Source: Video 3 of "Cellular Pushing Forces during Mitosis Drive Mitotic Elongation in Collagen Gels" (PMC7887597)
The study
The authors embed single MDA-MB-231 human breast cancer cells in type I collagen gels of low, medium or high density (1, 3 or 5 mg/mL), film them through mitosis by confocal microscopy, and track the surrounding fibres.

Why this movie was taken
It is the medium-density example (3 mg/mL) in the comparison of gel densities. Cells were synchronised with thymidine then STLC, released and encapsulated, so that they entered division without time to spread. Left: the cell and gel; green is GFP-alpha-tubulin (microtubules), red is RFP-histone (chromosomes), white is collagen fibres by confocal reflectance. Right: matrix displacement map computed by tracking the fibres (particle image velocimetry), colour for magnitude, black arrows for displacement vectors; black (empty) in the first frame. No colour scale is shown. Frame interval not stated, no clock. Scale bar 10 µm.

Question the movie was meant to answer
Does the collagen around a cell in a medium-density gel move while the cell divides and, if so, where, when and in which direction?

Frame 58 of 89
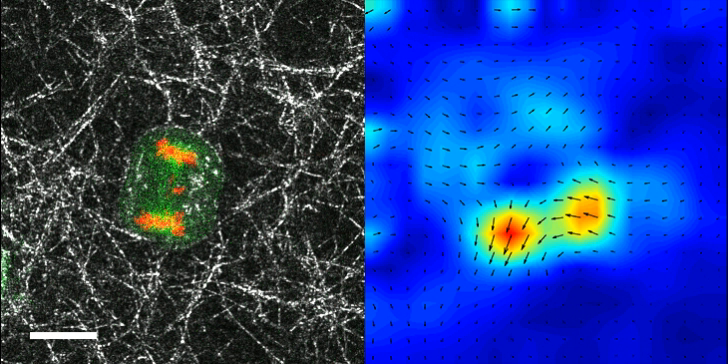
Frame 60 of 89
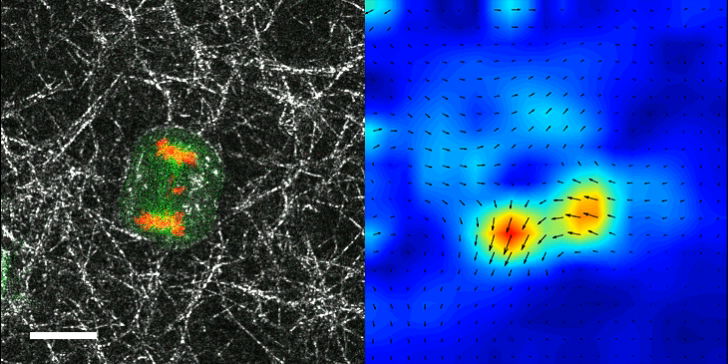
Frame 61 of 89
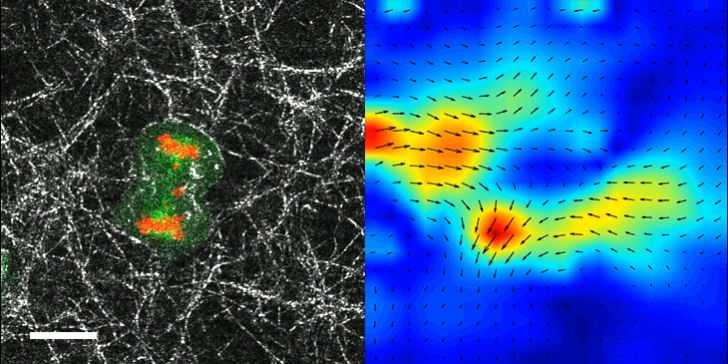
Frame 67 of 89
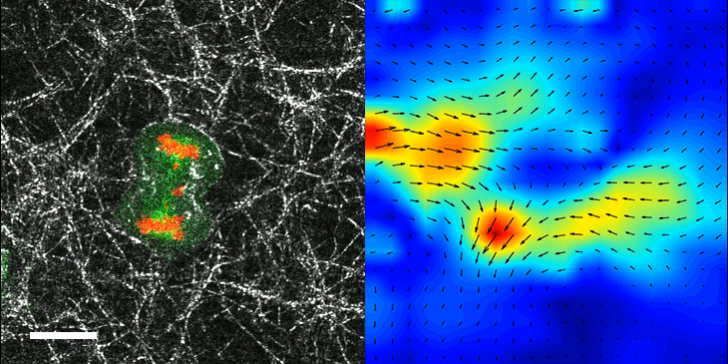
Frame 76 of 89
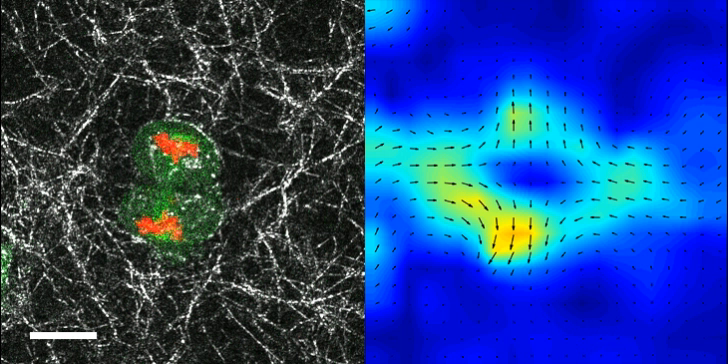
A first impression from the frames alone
The gel relaxes at the flanks while the cleft matures and the upper-pole push persists. Seen: inward flank displacement falls between frames 61 and 76 although two rounded daughters and a cleft now exist. Outward displacement beyond the upper pole persists and becomes more focused at the cell margin. The maps are cumulative, so a fall means fibres moved back. Inference: pulling and pushing are at least partly decoupled. Fibre detachment, lower ring tension, or the lower daughter bulging over one side of the cleft could each release the flank while the daughter still occupies space at the pole. Incomplete return could be continued load or plastic remodelling.

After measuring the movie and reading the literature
Gel partly springs back late in one division
In one dividing cancer cell, collagen drawn in beside the waist moved partly back in the last recorded image, clearly on the right side only, while gel further beyond the upper pole eased back too; none of four other movies opened showed a comparable fall on both sides.

The tests that would settle this cannot be run here: no z-stack, no clock, no contractility block or lysis, and one cell. The film holds six different images, so the claim rests on one step in 1 of 1 cell, and 0 of 4 other movies opened show a comparable fall on both flanks.

Around a dividing cell, gel is pushed out at the poles and drawn in at the waist. The first reader saw the waist part fall while the upper-pole push lasted, and inferred partial decoupling. The published maps do show it: right flank 0.58 to 0.34 of full scale, left 0.66 to 0.48, upper pole 0.40 to 0.40. I tracked the fibres independently, after recovering a synthetic shift. The right flank moved back by 0.14 um (0.08-0.17), surviving drift and affine removal. The left did not simply return: gel by the upper daughter moved back, gel lower down moved further in, and the regional change spans zero.

The contrast with the pole is weaker than stated. Only the two rows nearest the cell stayed displaced, on few patches overlapping the cell edge; all seven rows farther out fell. Against a general unloading, the lower pole fell only in the map (0.95 to 0.70), not in my tracking (0.09 to 0.08), and the cell itself was longer in the last image.

On the right, the return is largest near the cell, where the lower daughter widened by 17-18 pixels, about 2.6 um. That this bulge pushed the flank back is inference. It cannot explain the left, where the cell edge stayed put and displacement hardly decays toward the picture edge, near another cell.

Focus change is a serious rival: distant gel changed appearance more in this step (correlation 0.764 against 0.877-0.933 in the three before) and the cell section grew by a tenth. A longer interval could do the same.

Only two of the four other movies can test repeatability. The dense-gel flanks plateau; in Movie 1 one flank dips on 27-28 patches and the other holds. Movies 5 and 6 have little flank inflow.

Fig. S4A plots these same panels; the text I read says deformation increases through mitosis and does not mention the fall. The nearest outside paper I opened, PMC4872764, used similar imaging and reports deformation rising after cytokinesis, without a flank-pole comparison in the passages read.

Verdict: a small late return, measured on the right flank, already displayed in the paper; cause untested and decoupling not established.

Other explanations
1) Focal or other image change (about 30% as main cause). For: far-field correlation in this step 0.764 versus 0.877-0.933 in the three before; cell section grows 10% (10494 to 11537 px); reflectance mean dims 53.1 to 50.5. It would affect flank and far pole alike. Against: right fall is coherent, survives affine removal and is graded with distance; a longer interval would also lower correlation. Not excluded.
2) Outside source or transient on the left (about 15%). For: left inward displacement scarcely decays toward the image edge (about 0.45 near the cell, 0.34-0.38 um at the edge); another green cell lies at the left edge. Against: vectors point to the dividing cell.
3) Loss of ring tension or fibre detachment, with poles held independently, the first reader's decoupling (about 10%). For: map pole box stays 0.40; no lower-pole fall in my tracking. Against: 7 of 9 upper rows fell; Fig. S5 shows voids between ring and matrix in other cells. Untested.
4) Whole-gel drift: 0.07 um or less and subtracted; not the main cause.
5) Plastic remainder versus continued load: cannot tell; the cell was never removed.

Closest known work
Nearest outside paper opened: PMC4872764 (passages). Same: confocal reflectance and PIV of collagen around dividing cells. Differs: HT1080 elongated mode, frame-to-frame displacement, deformation low in mitosis and rising after cytokinesis; passages read give no flank-pole comparison. PMC7887597 (source, opened): same cell and maps, inward flank flow, post-ablation relaxation. What is left as new: only a verbal and measured description of the late partial fall already displayed in Fig. S4A. PMC6414652 (abstract only): matrix recoil after adhesion failure in migration. PMC5635002 (abstract only): irreversible collagen remodelling. The earlier alginate and zebrafish epicardial studies cited by the source were not retrieved.

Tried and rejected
Whole-gel drift (too small, subtracted). Affine distortion (right fall survives). Map-only smoothing artefact (my tracking gives the same direction at the right flank). Left flank as a uniform return (interval spans zero, pattern shifts down). Lower-pole fall as support for general unloading (map only, not in my tracking). First Movie 1 tracking used a wrong scale bar and was nonsense; rerun with high-pass filter and larger windows, with a visually estimated scale of about 0.114 um/px, so its micrometres are approximate. No focal test is possible from one plane.

